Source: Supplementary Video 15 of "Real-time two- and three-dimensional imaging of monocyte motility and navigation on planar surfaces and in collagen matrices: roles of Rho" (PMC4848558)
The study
The authors film primary human blood monocytes on flat surfaces and in loose or dense collagen type I gels, and use inhibitors to test what Rho, Rho kinase (ROCK) and nonmuscle myosin II do in cell shape and movement.

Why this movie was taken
It shows living monocytes in a dense collagen matrix (2.4 mg/ml, not itself visible) with the ROCK inhibitor Y-27632 (30 µM). Green is Alexa Fluor 488-conjugated anti-CD14 antibody, which labels monocytes. Single panel: 3D reconstructions from spinning disk confocal stacks (60x objective, 44 z-slices, 1 µm steps). According to the text, 3D views of the cells come first, then a time-lapse sequence, so changes of viewpoint are not cell movement. The white grid gives scale (1 unit = 7.04 µm, printed); coloured arrows give the axes. No clock is printed, and the time interval and whether a chemoattractant was present are not stated for this movie.

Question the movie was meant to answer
What 3D shape do ROCK-inhibited monocytes have in a dense matrix, and how do their shape and position behave over time?

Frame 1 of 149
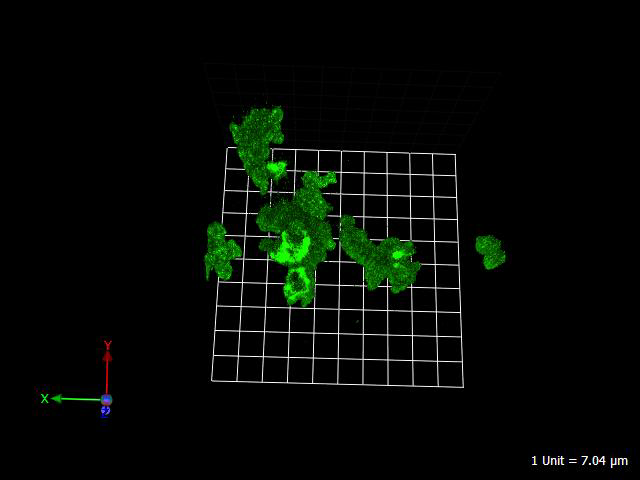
These are primary human blood monocytes embedded in a dense collagen gel, whose unlabelled fibres fill the dark space between them. Anti-CD14 antibody binds a lipid-anchored receptor on the plasma membrane, so the signal outlines each cell's surface rather than its actin or myosin. In confined leukocytes generally, actin polymerization pushes protrusions into matrix gaps, while Rho acts through ROCK to raise myosin II activity, and the resulting contraction rounds the body, squeezes the nucleus through pores and retracts the rear (in neutrophils, PMC3808352). Y-27632 blocks ROCK, so the movie asks what shape a monocyte takes, and whether it can relocate, when that contraction is weakened.

Most of the cells are already far from round. One extends a thick arm from a lobed body, spanning roughly 24 µm once its nearness to the viewer is allowed for, and others carry several blunt lobes. This fits protrusion continuing without effective retraction, but it is not a signature of the drug: untreated monocytes in the same gel density are also long, branched and blunt-lobed (Supplementary Videos 13 and 14). The central mass is probably several cells in contact or overlapping in depth. Its intense, ring-like CD14 patches may be membrane cut open at the edge of the imaged volume, or local receptor enrichment. Whether anything is moving cannot be judged yet.

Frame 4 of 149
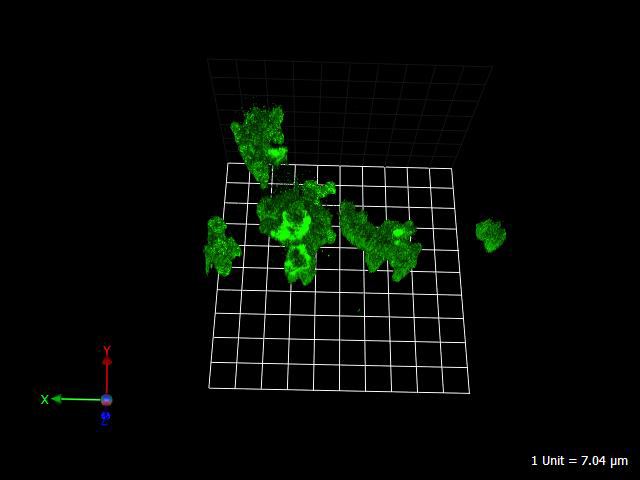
The monocytes hold the same forms here. The whole volume is being tilted together with its grid and axes, so nothing in this stretch is migration, retraction or new protrusion.

The tilt does reveal depth. In the central mass, the knobbed lobe slips partly behind the CD14-rich rings as they shift the opposite way, so the lobe lies much deeper in the gel. This supports overlap in depth, though it cannot separate stacked cells from one monocyte sending a process down through the matrix. The intense patches on three of the cell bodies all shift in the same direction, toward the far side, placing them on the viewer-facing side of the volume. That favours membrane cut open at the edge of the imaged stack over receptor clustering, without proving it.

The long arm stays thick and blunt as the angle changes. It is probably a solid, volume-filling protrusion pushed between fibres rather than a thin sheet, as might be expected when ROCK-driven contraction is weakened.

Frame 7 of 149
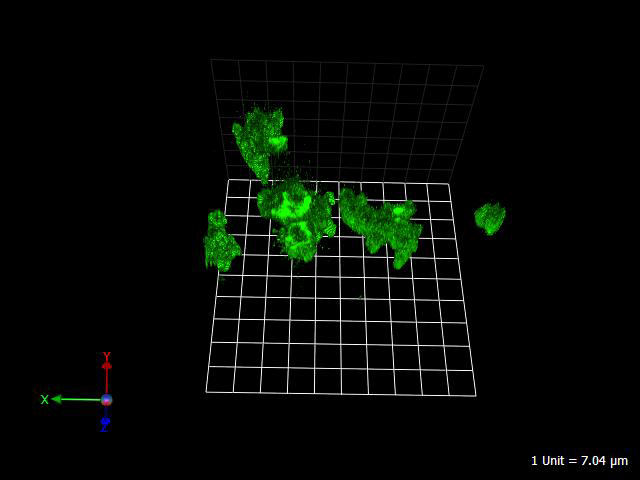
The monocytes again keep their shapes. The volume is still being tilted, and their apparent displacements follow depth, so there is still no evidence of crawling, protrusion or retraction.

The central mass probably extends through much of the 44-slice stack. Its two CD14-rich rings shift strongly toward the far side while its knobbed lobe moves the opposite way, with the grid plane, and is now nearly hidden. Labelled surface of intermediate depth lies between them. A rounded blood monocyte is typically only 10–15 µm across, so this suggests several cells stacked in contact, or a cell with a long process running down through the gel.

The monocyte with the long arm is also shaped in depth: its bright patch shifts more than its arm tip or lower lobes, which therefore sit deeper. Its lobes probably fill gaps between fibres at several levels, consistent with protrusion persisting when ROCK is inhibited. The specks around the central mass may be shed membrane, antibody aggregates or background.

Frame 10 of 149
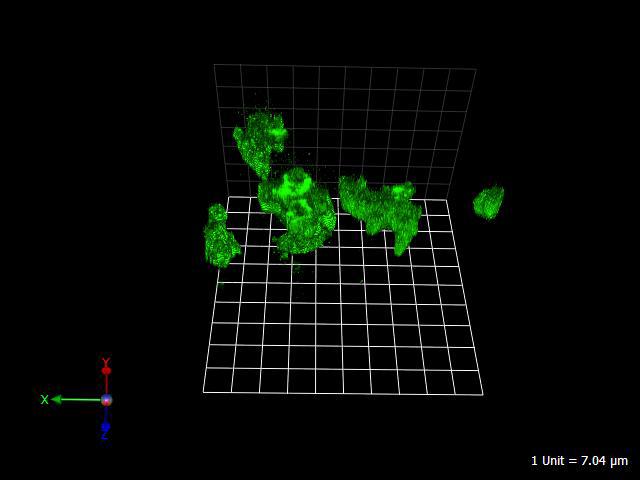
The monocytes still hold their shapes while the view tilts further. The change in the central mass is newly exposed surface, not fresh protrusion: as the two CD14-rich rings shift toward the far side, a broad labelled region emerges beneath the nearer ring. This strengthens the earlier reading that the mass extends deep into the gel. The deep surface now looks continuous up to the rings, but a membrane label without a nuclear marker cannot tell one large, lobed monocyte from several pressed together.

The long-armed monocyte keeps its thick arm and blunt lower lobes as the angle steepens, further evidence against a thin sheet. Its neighbour beyond the central mass has a ragged margin lying deeper than its bright patch, so its processes probably also enter gaps below the body. The isolated monocyte stays compact, roughly 8–10 µm across, so elongation under Y-27632 is not uniform here, unless part of that cell lies outside the imaged volume.

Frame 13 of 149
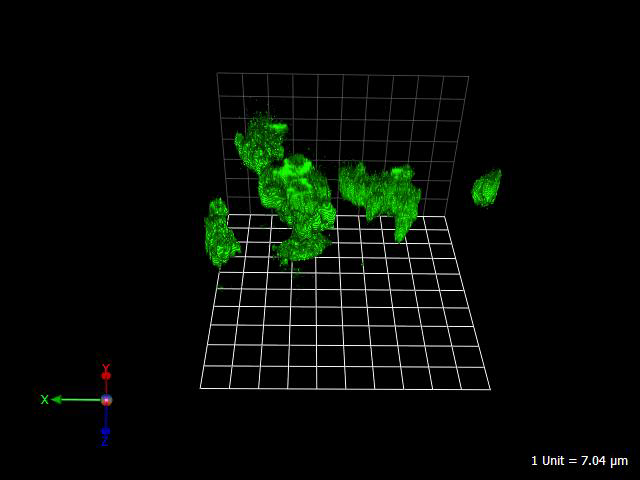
The monocytes show no sign of having moved or reshaped, because the view is still tilting with the grid, but the side-on angle now reveals how the central mass is built. Below the two CD14-rich rings it narrows to a waist roughly one grid unit (about 7 µm) wide, then flares into a deeper foot nearly twice as wide. This qualifies my earlier impression of a broad continuous deep surface. The waist could be a thick process widening into a matrix gap, as expected if protrusion continues while ROCK-driven retraction is weak, or the contact between two stacked monocytes.

On the long-armed monocyte and the neighbour beyond the central mass, the intense patches now look like thin, flat caps at the cell tops. This strengthens the reading that the imaged volume cuts through these cells, so their full shapes are probably not captured. The long-armed monocyte keeps distinct lobes reaching deeper into the gel, although axial blur probably exaggerates their length.

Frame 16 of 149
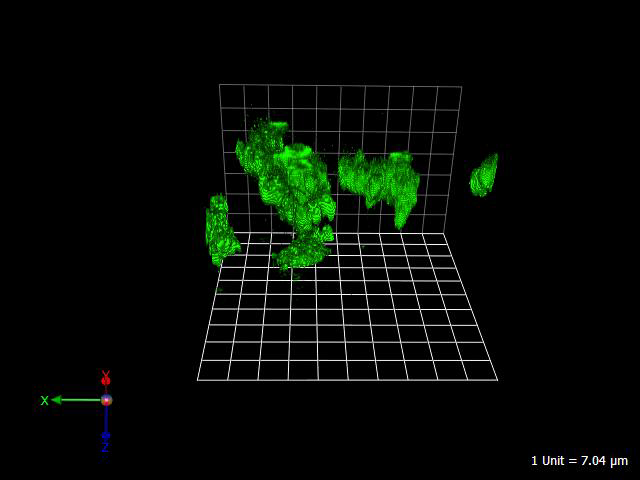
The monocytes still show no movement of their own. The steepening view turns more of their depth into visible length, and the central mass now looks less like one unbroken body. A dark gap has opened between its lower lobes and a small knob that had overlapped them in projection. The knob sits on the deeper foot, which now joins the mass above only through a narrow neck. This shifts the balance somewhat toward a separate monocyte lying beneath the others. A branched process with a thin connection remains possible, because a CD14 surface label cannot show whether cytoplasm is continuous through the neck.

The long-armed monocyte sends one tapering lobe well below its body, probably into a gap between fibres, as expected if protrusions persist when ROCK-dependent retraction is weak. The isolated monocyte, which I called compact, now looks elongated in depth, to roughly 12 µm, though axial blur probably contributes.

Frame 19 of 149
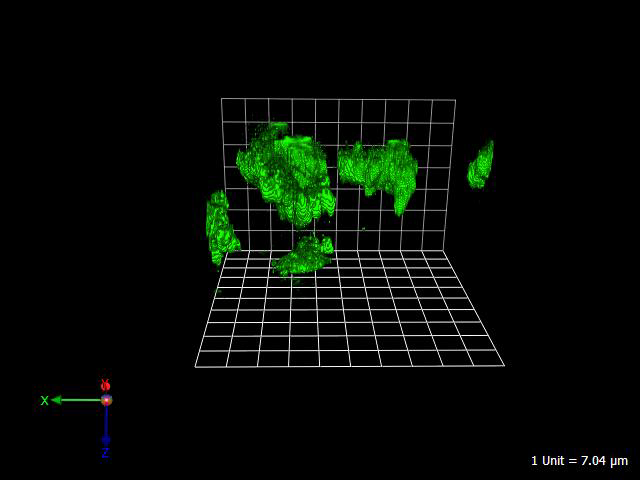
The deepest labelled body now looks like a separate monocyte below the central mass. As the view nears side-on, a dark gap a few micrometres wide opens right across the former neck, while both bodies keep their outlines and the grid tilts with them. This is a hidden space coming into view, not a cell detaching. It corrects my earlier reading of a waist or neck, which was probably overlap in projection. A connection too thin or dim to render, such as a fine tether, cannot be excluded.

The deep monocyte is broad, roughly 15 µm or more across, with a blunt side knob. The mass above ends in several blunt lobes reaching to similar depths, and the long-armed monocyte keeps its single tapering lobe. These irregular forms fit protrusions persisting in matrix gaps when ROCK-driven contraction is weak, though axial blur probably stretches the lobes. No migration or retraction has been shown yet.

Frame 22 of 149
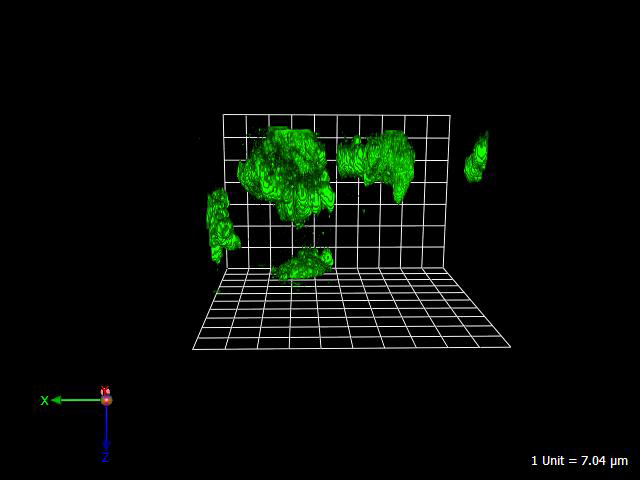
The monocytes have not moved: the nearly side-on view now shows how they are distributed through the gel's depth. The CD14-rich caps of the central mass and of the long-armed monocyte converge on almost one level, which strongly supports these cells being cut by the upper limit of the stack. Their upper parts are therefore missing from the reconstruction.

The gap above the deep monocyte now spans about one grid unit (7 µm), supporting separate cells, with only scattered specks between them. That deep cell is wider than tall, roughly 17 by 10 µm, although axial blur should stretch it vertically. It may be genuinely flattened, perhaps against the chamber floor, or cut by the lower limit of the stack.

The long-armed monocyte still carries its tapering lobe, and the central mass its blunt downward lobes, consistent with protrusions that are not effectively retracted when ROCK is inhibited. Their persistence over time remains untested.

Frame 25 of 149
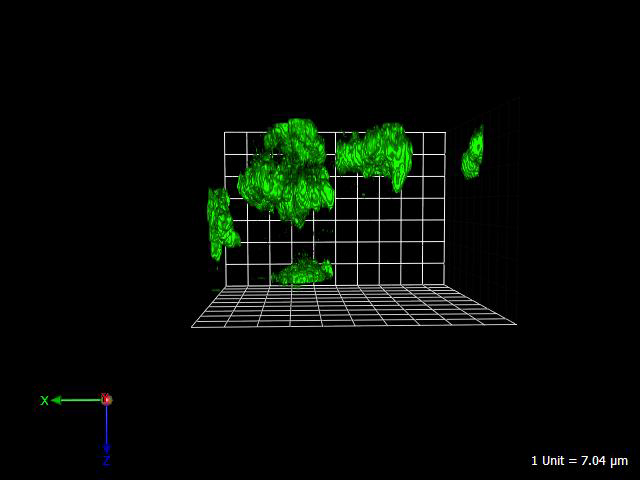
The monocytes show no movement of their own. The view is now almost edge-on, so vertical extent reads more nearly as true depth.

The central mass now shows a dark cleft between a capped upper lobe and a broader group of lobes below, though dimmer labelled surface still bridges part of it. This favours at least two monocytes in contact, but one deeply lobed cell remains possible.

The deep monocyte is roughly 19 µm wide and only about 8 µm tall, flatter than I estimated at the last view, with its underside close to the floor of the grid. It is probably either spread on a surface or cut by the lower stack limit.

The elongated monocyte across from the long-armed cell spans roughly 20 µm in depth, between the upper and lower limits, and ends in a blunt side foot. Its outer flank, however, is nearly straight and lies at the side of the imaged volume, so this cell is probably sliced lengthwise and only part of it is seen. Its length in depth fits a cell extended through matrix gaps with weak ROCK-driven rounding, although axial blur may exaggerate it, and its true width and shape cannot be judged.

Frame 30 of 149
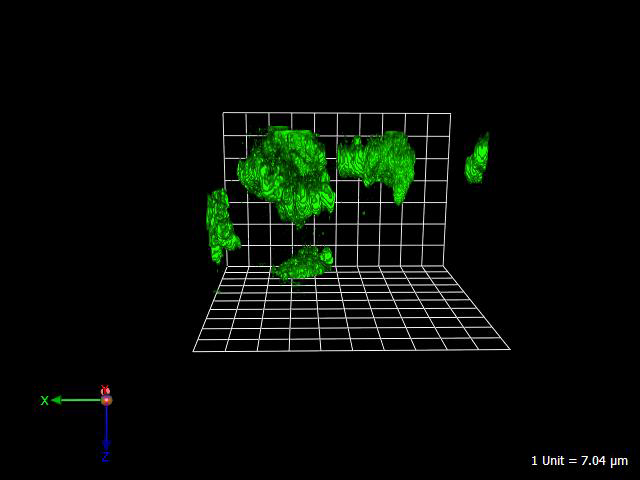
The monocytes show no movement of their own. The tilt reaches its edge-on limit and then reverses, and the cells return through essentially the same outlines, as expected of a single reconstruction seen from different angles.

The central mass and the body of the long-armed monocyte now end above in straight, level edges. A cell surface pressed against irregular collagen would be unlikely to form such edges, so this is the clearest evidence yet that the upper stack limit cuts both cells. The cleft in the central mass has closed by overlap, which leaves the number of monocytes there unresolved.

The deep monocyte shows more of its upper surface, with a distinct knob at one end, so it is broad and low but not smooth. The narrower gap above it is also perspective, not approach. The long-armed cell keeps its tapering lobe, a shape consistent with weak ROCK-driven retraction, but whether the lobe persists needs the time-lapse.

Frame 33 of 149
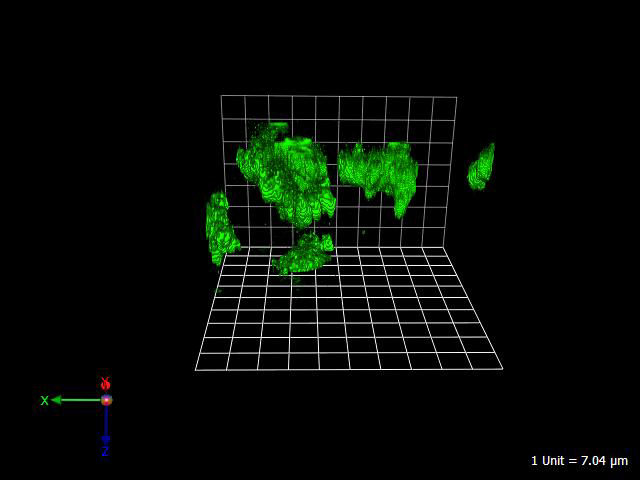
The monocytes still show no movement of their own. As the view tilts back toward the top, the central mass separates into two capped parts at nearly the same depth. A smaller cap, with dimmer, speckled surface below it, emerges behind the main one, and a dark notch opens between them. Both tops are probably cut by the upper stack limit, so the notch could divide two neighbouring monocytes or two upward lobes of one cell whose junction lies lower down, where labelled surface still appears continuous.

The long-armed monocyte's arm is about 12 µm deep in the near side-on views, similar to much of its body, and carries a small upward spur. Axial blur inflates that depth, but the form still fits a bulky protrusion filling matrix space, as expected where ROCK-driven contraction is weak. The deep monocyte keeps its low body and side knob, and its apparent approach to the mass above is perspective.

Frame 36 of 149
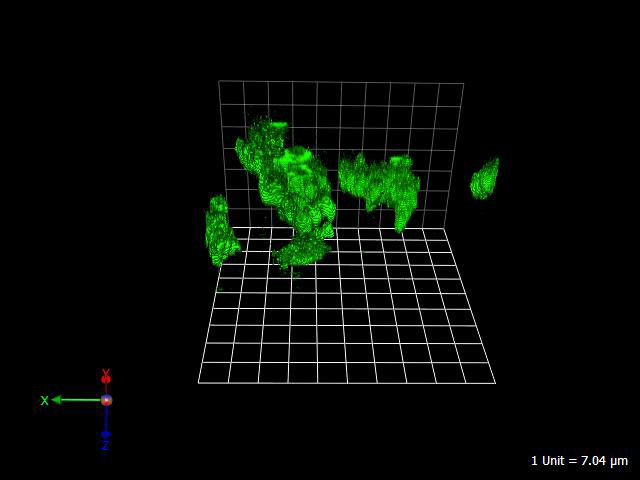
The monocytes show no movement of their own. As the view keeps tilting back toward the top, the far part of the central mass pulls clear of the near part in projection. The far part now shows as a body roughly two grid units (about 14 µm) wide, with its own cap and a blunt side lobe, joined to the near part only lower down. Its near-cell size shifts the balance somewhat toward two monocytes in contact, although a CD14 surface label still cannot exclude one deeply lobed cell.

The near cap opens into a bright rim around a darker centre. That is what surface-labelled membrane would look like if the stack limit sliced through the cell and exposed its unlabelled interior, so it further weakens receptor clustering as the explanation.

The deep monocyte's knob again overlaps the lobes above, closing the gap by perspective rather than by contact. The long-armed monocyte keeps its arm and tapering lobe, but their persistence under ROCK inhibition remains untested.

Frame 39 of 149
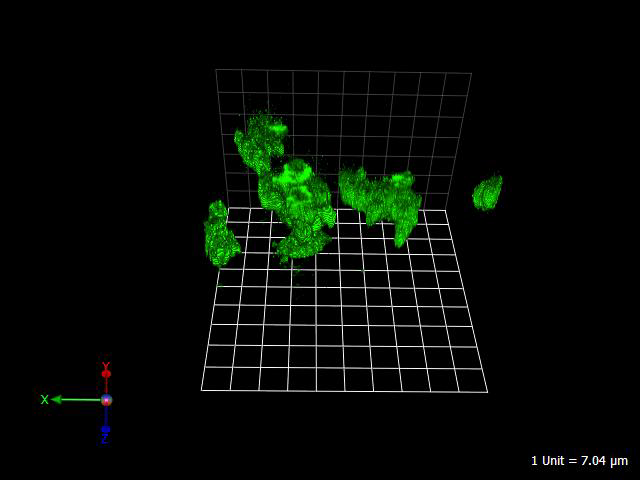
The monocytes still show no movement of their own, but the returning tilt shows that the far and near parts of the central mass are more distinct than they looked. The dark notch between them widens until the far body, with its own cap and ragged upper margin, meets the near one only at a tapered lower corner a few micrometres across. That favours two monocytes touching or merely overlapping, though a process joining them remains possible. The far body is probably the neighbour beyond the central mass that I described early on, so treating it as part of that mass was likely a mistake caused by projection.

On the near body, the main CD14-rich rim now opens around a darker centre, and a second, smaller ring reappears below it. Both fit membrane cut by the stack limit. The deep monocyte slides back under the lobes above by perspective, and the long-armed cell keeps its arm and tapering lobe.

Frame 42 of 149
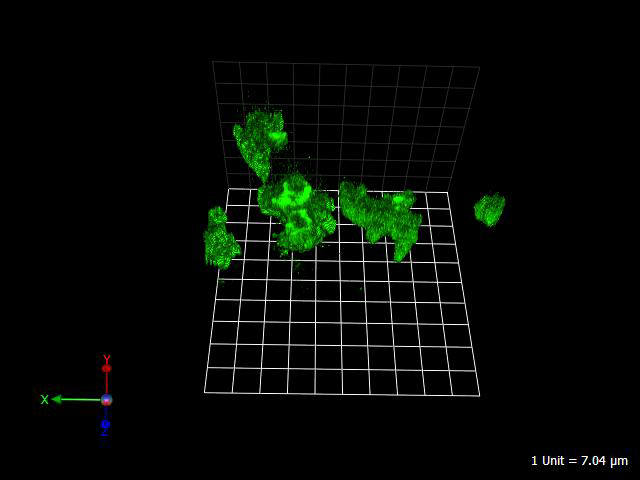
The monocytes show no movement of their own, but as the view nears the top, features lying in the plane of the gel can be told from those stretched by axial blur. The long-armed monocyte's tapering lobe shortens only slightly in projection, so part of its length runs sideways through the matrix and blur cannot account for all of it. That makes it a more convincing protrusion, the kind expected to linger if ROCK-driven retraction is weak. The isolated monocyte instead shortens toward a nearly round outline, so its earlier elongation lay mostly in depth and may be largely blur.

In the near body, the second CD14 ring now opens around its own dark centre, beside the main one. The upper stack limit probably slices two upward lobes of one cell, or two adjoining monocytes. The far neighbour now reaches this body only with its narrow tip, further favouring a separate cell. The deep monocyte is again mostly hidden beneath, by perspective.

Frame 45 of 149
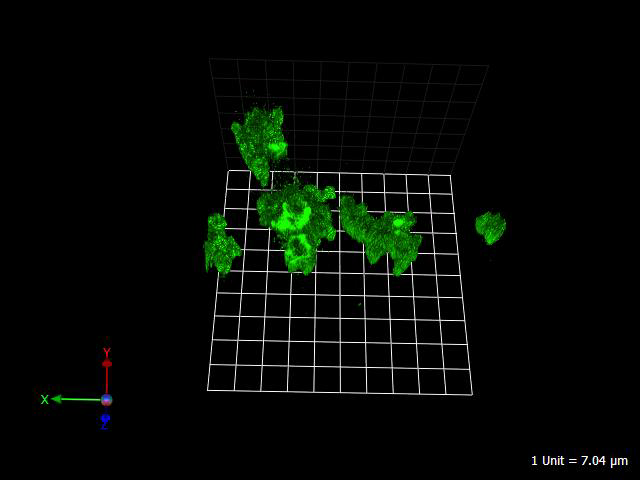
The monocytes still show no movement of their own. The view continues toward the top, and the deep monocyte slides under the near body and starts to emerge on its far side. Its knob travels with the grid plane while a second knob beside it shifts the opposite way with the CD14-rich rings. The two knobs therefore lie at different depths and probably belong to different cells.

With the deep cell no longer behind it, the smaller ring sits on a blunt lobe about one grid unit (7 µm) wide, ending in two short prongs. This is probably an upward lobe sliced by the stack limit, though a second monocyte remains possible. The far neighbour's tip now clears the near body by a narrow, speckled gap, strengthening the case for a separate cell.

The long-armed monocyte's tapering lobe shortens further while its arm barely changes. The arm is thus the more secure evidence of elongation in the gel plane under ROCK inhibition.

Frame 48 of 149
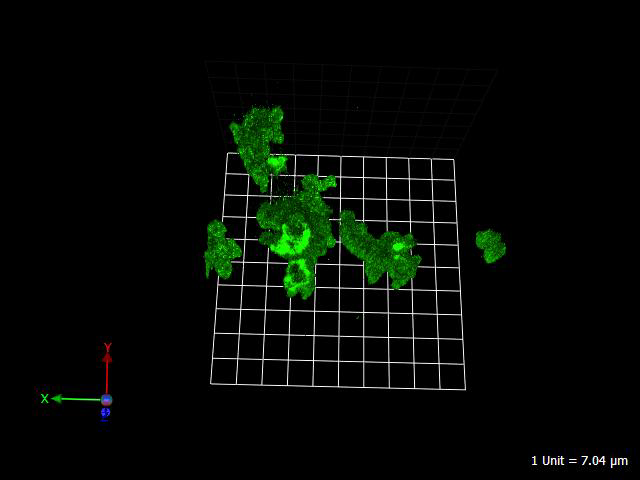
The monocytes still show no movement of their own. As the view turns further toward the top, it exposes processes that had overlapped their cell bodies. On the far neighbour, a dark notch now sets the CD14-rich cap apart from a side lobe, and the cap meets the body only along one edge. The cap is therefore probably the cut end of a separate upward process, rather than the top of the body itself.

The near body's smaller ring likewise shifts farther out on its lobe, as expected of a process rising toward the upper stack limit. From beneath the opposite side, more of the deep monocyte emerges as a blunt, knob-ended extension. The long-armed cell's arm barely changes while its tapering lobe foreshortens again. Branching at several depths fits protrusions left unretracted when ROCK is inhibited, but untreated monocytes in the same gel density branch too (Supplementary Videos 13 and 14), so how these processes behave over time will say more than their shape.

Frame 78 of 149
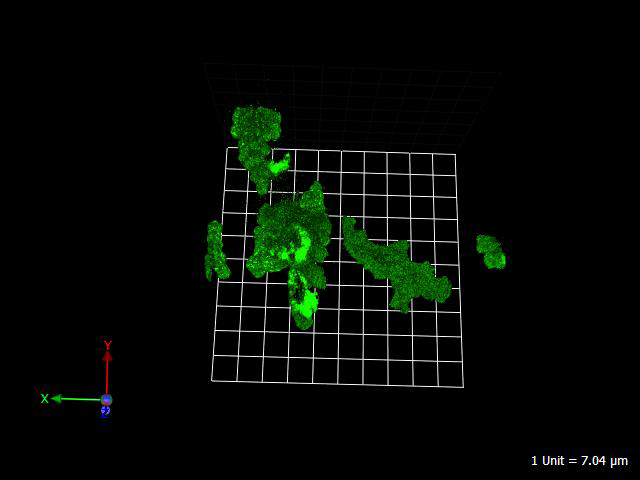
The monocytes are now changing shape themselves: after the tilt the view was held on the same first time point, and this is the first new one, so one interval of unknown length has passed. The long-armed monocyte's body end advances roughly 9 µm toward the isolated monocyte, while its arm tip stays nearly in place and thins. The cell stretches from about 24 to 33 µm, allowing for perspective. This fits a front that still pushes, probably by actin polymerization, ahead of a tail that has not yet followed, though one interval cannot establish polarity. Its CD14-rich cap has vanished, probably because that lobe withdrew below the upper stack limit, further evidence against a fixed receptor cluster.

The near body stays put while its cut lobe lengthens by about 5 µm. A blunt lobe also emerges from under its flank, opposite the deep monocyte, whose hooked prong shortens to a cone. The new lobe has the coarse, bright labelling of the deep monocyte rather than the near body's dimmer surface, so the deep cell is probably pushing through the gel beneath its neighbour with its rear following, although the view from above hides the connection. The monocyte at the grid edge loses its inward lobe, either by withdrawal or by shifting out through the side of the volume. ROCK inhibition has abolished neither protrusion nor retraction.

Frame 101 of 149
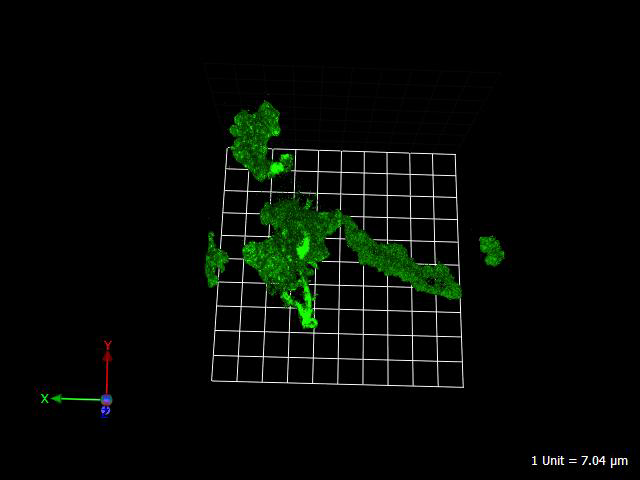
The long-armed monocyte keeps one end almost fixed and probes repeatedly with the other. Its leading end first pushes about 6 µm farther, withdraws about 5 µm by the next time point, splays into several lobes, then narrows to a taper, for a net gain of only 2–3 µm. Its side lobes are lost and the cell becomes a spindle about 36 µm long. Such lobes probably test matrix gaps by actin polymerization, and their loss shows that local withdrawal still works under ROCK inhibition.

The deep monocyte's trailing prong thins to a small remnant on one side of the near body while the lobed front spreads farther from under the other. This supports the deep cell crossing beneath its neighbour, rather than the near body growing a lobe. The near body itself extends a process that meets the long-armed cell's tail tip in this view and stays there, though contact in depth is unproven. Its cut lobe opens into a ring, then abruptly narrows to strands ending in a CD14-rich knob, either a thinning tail or a change in where the stack limit cuts the lobe.

The monocyte at the grid edge shrinks to a ragged strip against the side of the volume, so it is probably withdrawing or moving out of view. The far neighbour shortens its tail by roughly 3 µm and otherwise keeps its place.

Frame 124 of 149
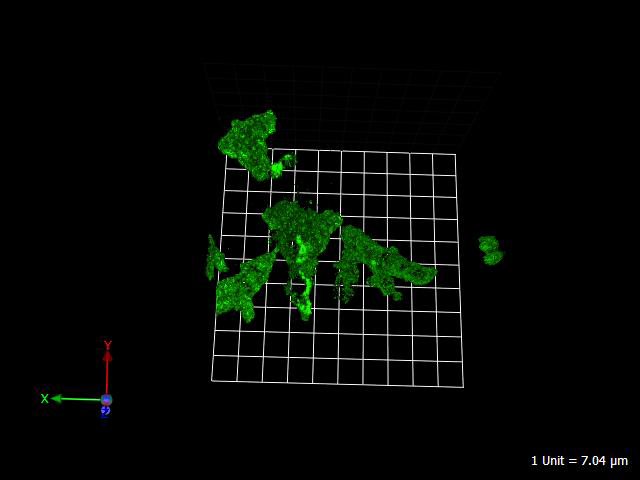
The deep monocyte now pulls clear of the near body and is revealed as a separate cell moving through the gel despite ROCK inhibition. Its visible body shifts outward by about 10 µm, most of it early, until its front reaches the side of the imaged volume and is cut along a straight edge. That edge lies where a cell near the bottom of the gel would be cut, which supports its identity. If so, its centre has travelled roughly 30 µm from its starting place on the other side of the near body, a minimum because the front now continues out of view. Its front carries lobes while its rear narrows to a taper pointing back at the near body, so protrusion probably leads and enough rear retraction remains for the body to follow. In monocyte-derived dendritic cells, Y-27632 likewise spares migration in dense gelled collagen while blocking it in porous fibrillar collagen (PMC5936769), so movement here is not paradoxical.

The long-armed monocyte does the opposite. Its tail leaves the near body, first pointed and then blunt, while its front withdraws about 7 µm. The cell shortens from about 36 to 26 µm and puts out two side lobes, so the fixed front and anchored tail were temporary. A CD14-rich patch appears at mid-cell and vanishes again, probably as an upward lobe crosses the stack limit. Without an untreated cell in view, any loss of efficiency cannot be judged.

